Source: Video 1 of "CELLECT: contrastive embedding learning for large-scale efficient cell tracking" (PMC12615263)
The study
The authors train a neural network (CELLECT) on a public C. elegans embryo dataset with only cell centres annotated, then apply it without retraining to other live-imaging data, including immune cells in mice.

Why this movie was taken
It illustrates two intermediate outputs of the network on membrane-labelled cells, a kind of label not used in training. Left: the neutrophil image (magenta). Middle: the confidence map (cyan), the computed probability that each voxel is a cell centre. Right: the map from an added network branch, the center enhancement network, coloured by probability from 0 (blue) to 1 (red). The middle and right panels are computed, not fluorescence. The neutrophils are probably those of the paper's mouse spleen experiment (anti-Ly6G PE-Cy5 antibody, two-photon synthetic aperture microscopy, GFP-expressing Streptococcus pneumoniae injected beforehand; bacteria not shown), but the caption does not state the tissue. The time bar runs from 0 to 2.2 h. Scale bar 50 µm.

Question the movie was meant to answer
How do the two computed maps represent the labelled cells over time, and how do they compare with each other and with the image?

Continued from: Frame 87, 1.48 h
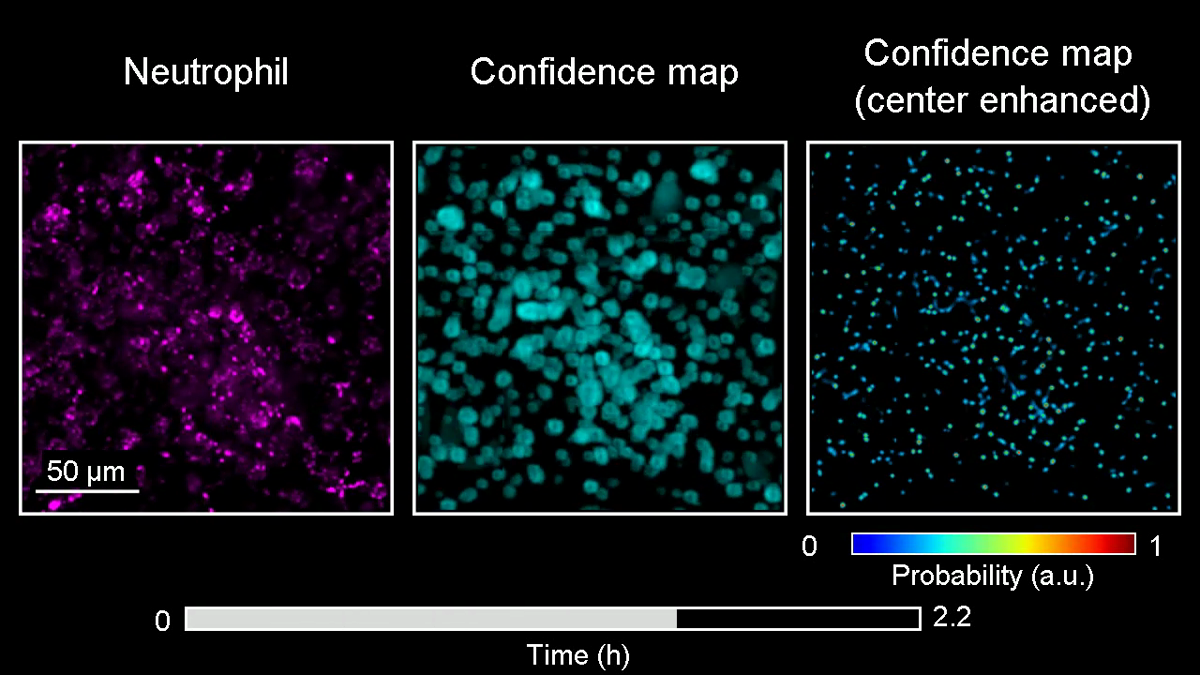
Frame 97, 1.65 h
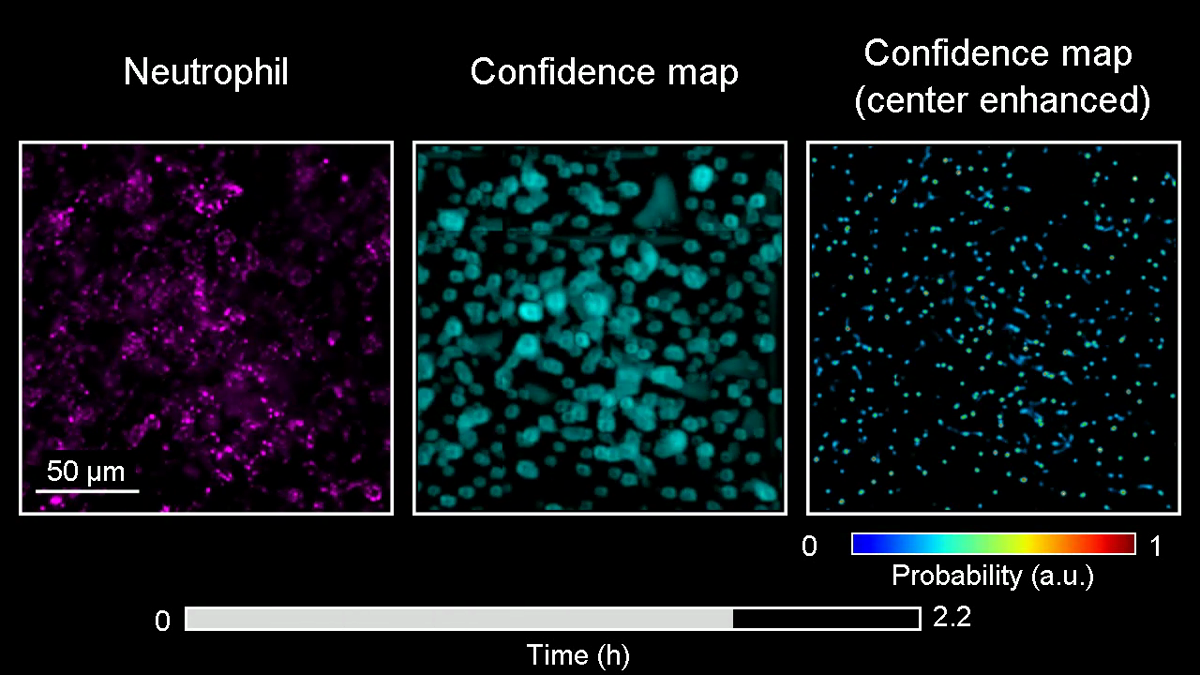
The field steps again, partly back toward its earlier view, and this accounts for much of the change in the neutrophil gathering. Between 1.53 and 1.55 h the whole membrane image jumps about 1.5 µm sideways, opposite to the shift near 1.46 h, and its label dims by about a tenth; the maps follow one frame later. The image afterwards resembles the one before 1.46 h more than the first frames after that shift. Tissue or focus was probably displaced for about five minutes and then partly recovered. Two bright bodies near the top remain visible throughout, presumably because they are tall or sedentary enough to stay in view.

After the step, the lower confidence-map core is looser and breaks into lobes. Bodies also fuse in the middle of the field by 1.60–1.65 h, very roughly 45 µm from the lower core. Membrane puncta lie through the middle too, where label has become stronger, so neutrophils are probably collecting there, although depth contributes. The elongated body beside the core, seen only while the field was displaced, gives way to a compact one in the same step, so this need not mean that a cell rounded up or a pair separated.

The center-enhanced points, crowded low in the core at 1.53 h, are more evenly spread by 1.65 h, as expected from either loosening or the altered depth. Dim, smooth patches and straight streaks persist without matching label, again probably network artefacts.

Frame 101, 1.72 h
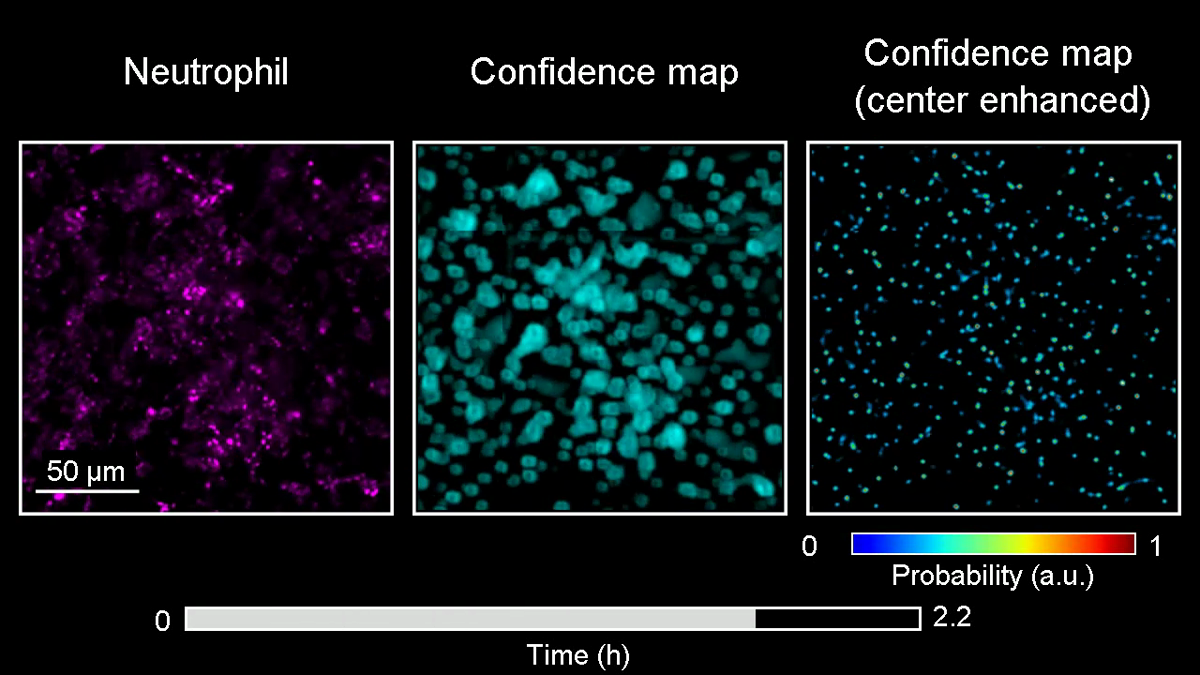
The neutrophils form two neighbouring gatherings, but the whole field also makes its largest jump of the movie so far. Between 1.68 and 1.70 h the membrane image shifts 2–3 µm in one step, and correcting for that sideways shift does not restore its usual resemblance to the previous frame. The computed maps jump one frame later, between 1.70 and 1.72 h. A tissue or depth movement, or a gap in recording, is much more likely than every cell crawling at once, so cells should not be followed across it.

The two gatherings are already present before the jump: in the confidence map, bodies fuse in the lower one from 1.67 h and in the one above it, about 50 µm away, and membrane puncta concentrate at both sites. Both remain at 1.72 h, so they probably extend through some depth. Cells probably shuffle within and between them, but refusing over about four minutes could also be the network merging poorly resolved shells. The center-enhanced points are crowded mainly in the lower group.

Beside the upper group, a compact body becomes club-shaped with a narrow tail, as a crawling neutrophil with a trailing uropod might, though its length also suits two touching cells. One of the two bright bodies near the top gives way to a smaller one, and label and a confidence body appear at the field's edge, exactly with the jump. These changes are therefore better explained by a new view of the tissue than by cells leaving or arriving.

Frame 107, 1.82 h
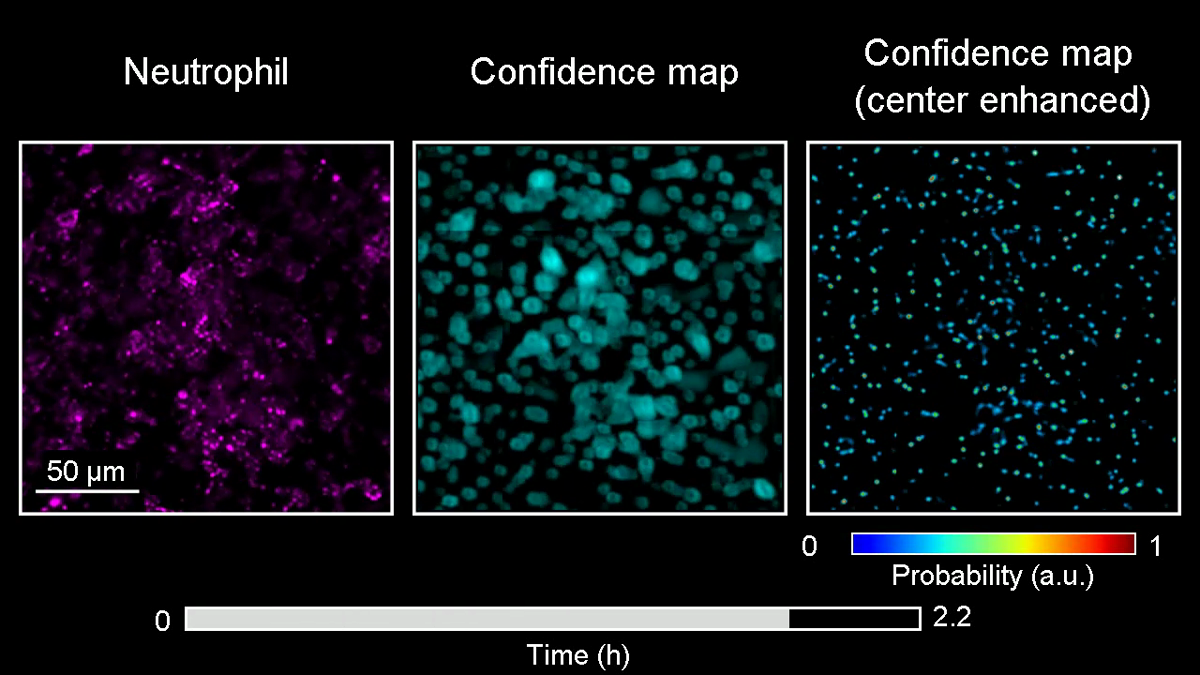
The two neutrophil gatherings persist side by side for another six minutes while the displaced field drifts back. Cells across the field slide together by about 3 µm, opposite to the jump near 1.70 h, and the membrane image partly regains its earlier pattern. Tissue is therefore probably relaxing toward its previous position, and this shared movement should not be read as migration.

In the confidence map the gatherings stay near their sites while their fused outlines keep changing, and membrane puncta still mark a patch near the middle and a broader one below. Neutrophils are probably shuffling locally while retained, with no clear growth or merger.

The club-shaped body beside the upper group loses and regains its tail but stays almost in place. This weakens the comparison with a crawling neutrophil; a sedentary cell changing shape, or touching cells resolved differently, fits better.

At 1.82 h both masses look dimmer and the lower one more open, but the entire confidence map dims by about a fifth in that single step while the membrane label does not, as it also did briefly at 1.77 h. This is therefore mostly a change in the map's scale, not dispersal of cells. Low-probability center-enhanced points still crowd both gatherings. The group at the field's edge also shrinks, which may owe something to the drifting view.

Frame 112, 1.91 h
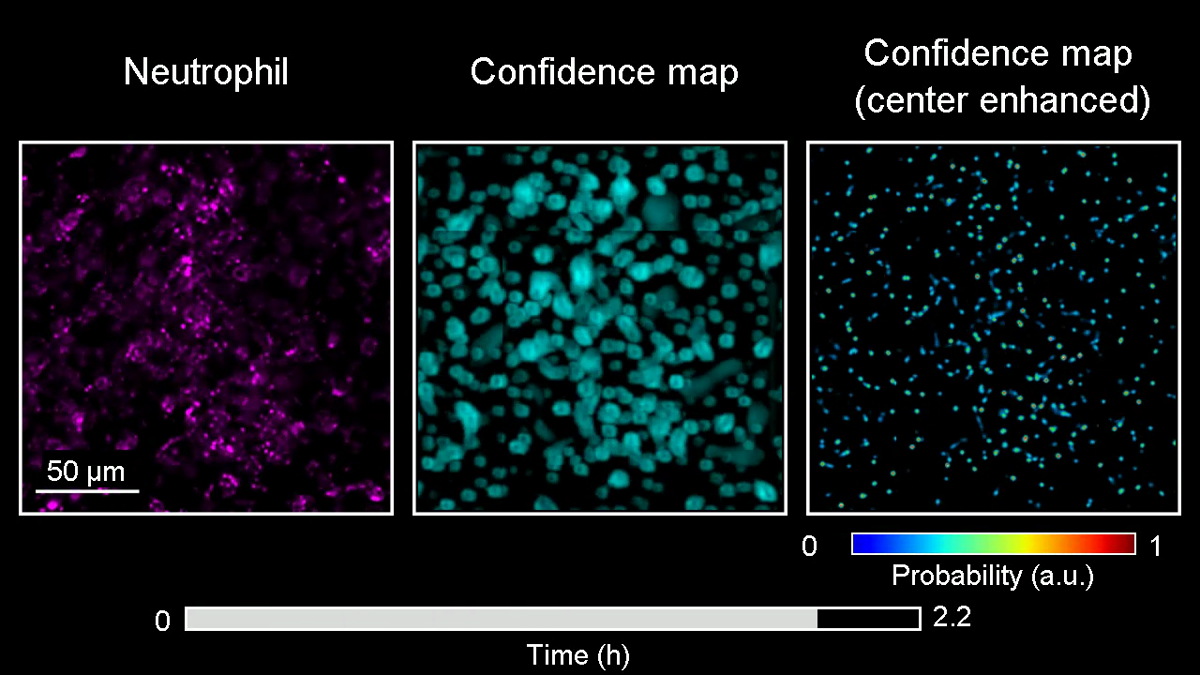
The two neutrophil gatherings become less distinct over about five minutes, mainly as the upper one opens up. Its confidence-map mass is still fused at 1.84 h, separates into discrete bodies with gaps by 1.86–1.89 h, and partly reconnects as thin branches by 1.91 h, while membrane label there thins by about a tenth. The lower mass is continuous at 1.84 h and then loosens slightly while small bodies fill the space between the groups. The field is now almost steady, so neutrophils are probably spreading within and between the gatherings. The center-enhanced points hardly change in number at either site and membrane puncta still mark both regions, so better splitting of touching shells by the network could contribute.

Beside the upper group, a bright body becomes compact and stays put until 1.89 h, then gives way to smaller ones, perhaps a sedentary cell leaving or touching cells being resolved. Near the top, label and confidence bodies rearrange together, suggesting that some cells there are now less sedentary. A smooth, dim patch nearby enlarges and gains a straight edge without matching label, again favouring network error.

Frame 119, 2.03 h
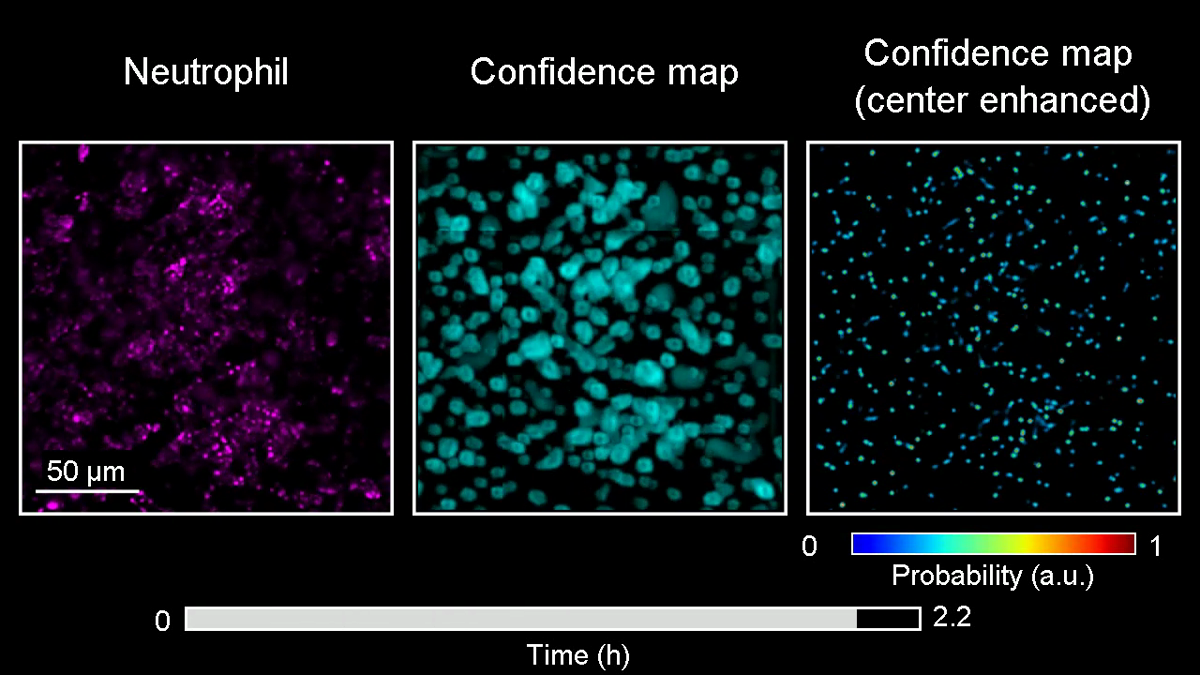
The neutrophils again form distinct gatherings, so the spreading noted at 1.91 h was temporary. In the lower group, membrane label concentrates by 1.96 h, to roughly a quarter more than at 1.91 h relative to the field, and remains so at 2.03 h. The confidence map there looks broken into lumps at 1.96 h, but the whole map is dim at that moment; it is a compact mass from 1.99 to 2.03 h, and low-probability center-enhanced points crowd together. Because the image and both maps agree, local packing of cells is more plausible than fusion by the network alone. A small step of the whole field at about 1.94–1.96 h means that a depth change could contribute. Something local probably keeps retaining neutrophils there, but no attractant or adhesion is shown.

The upper group also reconnects in the confidence map by 2.01–2.03 h, and puncta gather in a patch near the middle, but its center-enhanced points stay more spread out. Near the top, two bright bodies mostly hold position, so some cells there probably remain sedentary. Smooth, dim patches persist without convincing label, still favouring network artefacts.

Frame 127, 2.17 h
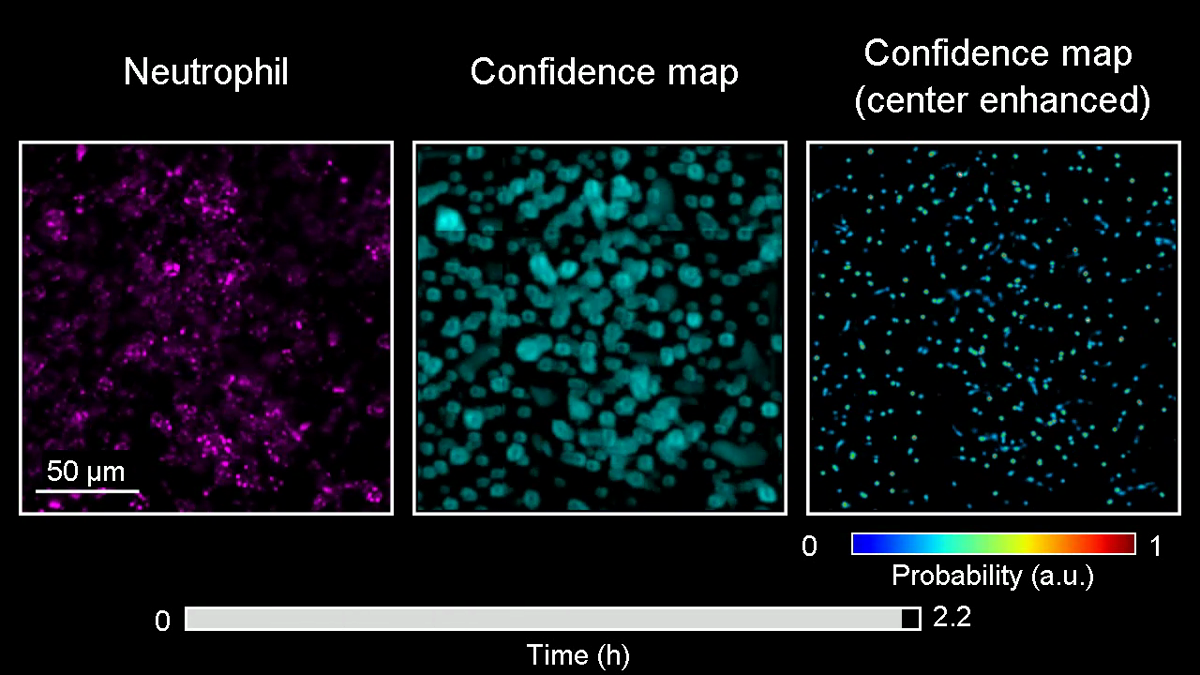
The neutrophil gatherings loosen again near the end of the recording but do not disperse. The change begins earlier in the lower group: by 2.06 h its label has lost most of its recent concentration and gaps open in the confidence-map mass, and it continues to open into smaller bodies by 2.15–2.17 h, while the upper one thins into branches. A brief shift of the field by about 1 µm at 2.06 h may contribute to the start. Label and bodies meanwhile increase at the lower margin, so cells have probably spread outward locally, yet membrane puncta still mark both sites. The whole confidence map also dims toward 2.17 h, which exaggerates the last part.

Near the field's edge, a bright body builds unevenly and is strong by 2.15 h. Clustered membrane label there suggests touching neutrophils, but its straight lower edge lies on a processing boundary, so its outline is not a cell shape. One of the two sedentary bodies near the top gives way by 2.15 h.

Over the movie, label at the lower site rose by about 40% in the first hour and then fell back, while the middle site gained label later, mostly between about 1.0 and 1.7 h. This resembles gatherings that grow, stop and loosen, as in other work where neutrophils limit their own swarms by desensitising attractant receptors (PMC9038224), though depth changes may add to it. The confidence map best shows crowding; the center-enhanced map better separates candidates, but at low probability and with little change in number.

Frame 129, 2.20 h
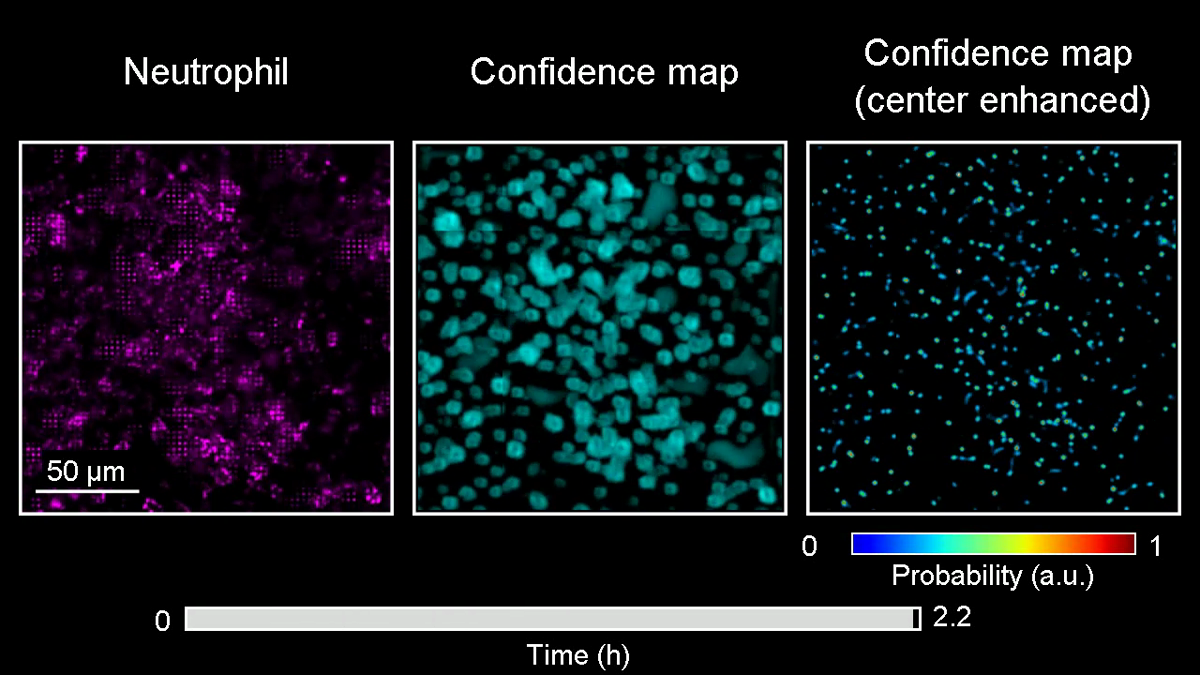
The neutrophil gatherings stay loose and in place over the last two minutes, with only local rearrangement. In the confidence map, the lower group remains a set of lobes separated by gaps, and the upper one keeps its branches while an elongated body beside it shortens and lengthens again without leaving. Neutrophils are probably still shuffling while being retained. The map is no dimmer now, so dimming alone does not explain the openness noted at 2.17 h.

The strong body near the field's edge becomes rounder and extends past its former straight lower limit, which supports touching cells previously cut off at a processing boundary. Membrane label still marks both gatherings, but its regular dot grids are an image artefact, not antibody clusters or new membrane structure. The center-enhanced points show no matching grid and remain crowded and mostly low in probability. Smooth, dim patches persist in the confidence map without matching cells.

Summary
Neutrophils, probably in mouse spleen, are seen by their surface label, and the network infers centres from these shells. In other work, splenic neutrophils cluster after bacterial challenge with the help of CXCL2 (PMC8089477), and swarms also use LTB4 and later limit themselves (PMC9038224). Here the cells start unevenly scattered (0.00 h), and by 0.09–0.22 h those around the middle appear to draw into a cluster just below the centre. Membrane label there rises by about 40% until about 1.05 h while its outline repeatedly loosens and regroups, then falls. A second site nearer the middle gains label from about 1.0 to 1.7 h, and two gatherings about 50 µm apart are distinct by 1.65–1.82 h. They spread at 1.91 h, pack again by about 2.0 h and loosen from 2.06 h. The whole field also jumps at 0.64, 1.46, 1.55 and, most strongly, 1.70 h, the last drifting back by about 1.84 h. These jumps are more likely tissue or depth movements than crawling. Neutrophils are probably retained locally while they shuffle, in gatherings that grow and then decline. No attractant, adhesion or bacterial contact is shown, and individual paths cannot be followed.

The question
The movie answers this partly. The confidence map turns membrane puncta and rings into filled bodies but fuses crowded neutrophils (0.55, 1.48 h). Most isolated bodies are near 6 µm, smaller than the roughly 10 µm rings. The center-enhanced map shrinks candidates to points, separating many neighbours, though mostly at low to middle probability and with some streaks (0.00, 1.05 h). About three quarters of its isolated points sit on a bright punctum and very few in a dark, ringed interior, so it often marks patches of label rather than centres of shells. Both maps run one frame, about a minute, behind the image. They follow regional crowding, and all three panels agree best at 2.03 h, but the number of points at each site changes little while label rises and falls, so points do not measure accumulation. The whole confidence map also brightens and dims briefly while label is steady (1.82 h). Smooth confidence patches lack matching label (0.00, 2.20 h), and the center-enhanced map shows few points there. Without annotated centres or linked tracks, the movie cannot show which points are real cells or whether identities persist.

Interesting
First, label builds up at the lower site for about an hour and then falls as it increases nearer the middle. This could mean exchange or relocation between local anchors such as trapped bacteria, damaged tissue or a vessel, with self-limited swarming at each. I am moderately sure of the rise and fall, less sure that cell number follows, because depth also changes. Photoconverting cells inside a gathering would measure exchange; imaging bacteria and vessels with a fixed tissue landmark for depth, or blocking LTB4 receptor, CXCR2 or integrins, would test the anchor.

Second, some bodies near the top hold position while neighbours rearrange, perhaps adherent or phagocytosing cells, or the more static immature neutrophils reported in spleen (PMC8089477). I am moderately sure of the stillness before 1.44 h, less sure they are single cells. A sparse cytoplasmic or nuclear label, tracked alongside GFP bacteria, would test this.

Third, Ly6G-type label appears largely as puncta rather than continuous rings, possibly antibody clustering, internalisation or shed membrane, and the network often takes puncta for cells. I am fairly sure of the match between points and puncta, unsure of what the puncta are. Non-crosslinking Fab fragments, an acid wash of isolated cells or a genetic membrane reporter would distinguish these, and a nuclear label in the same cells would show how many points are true centres.

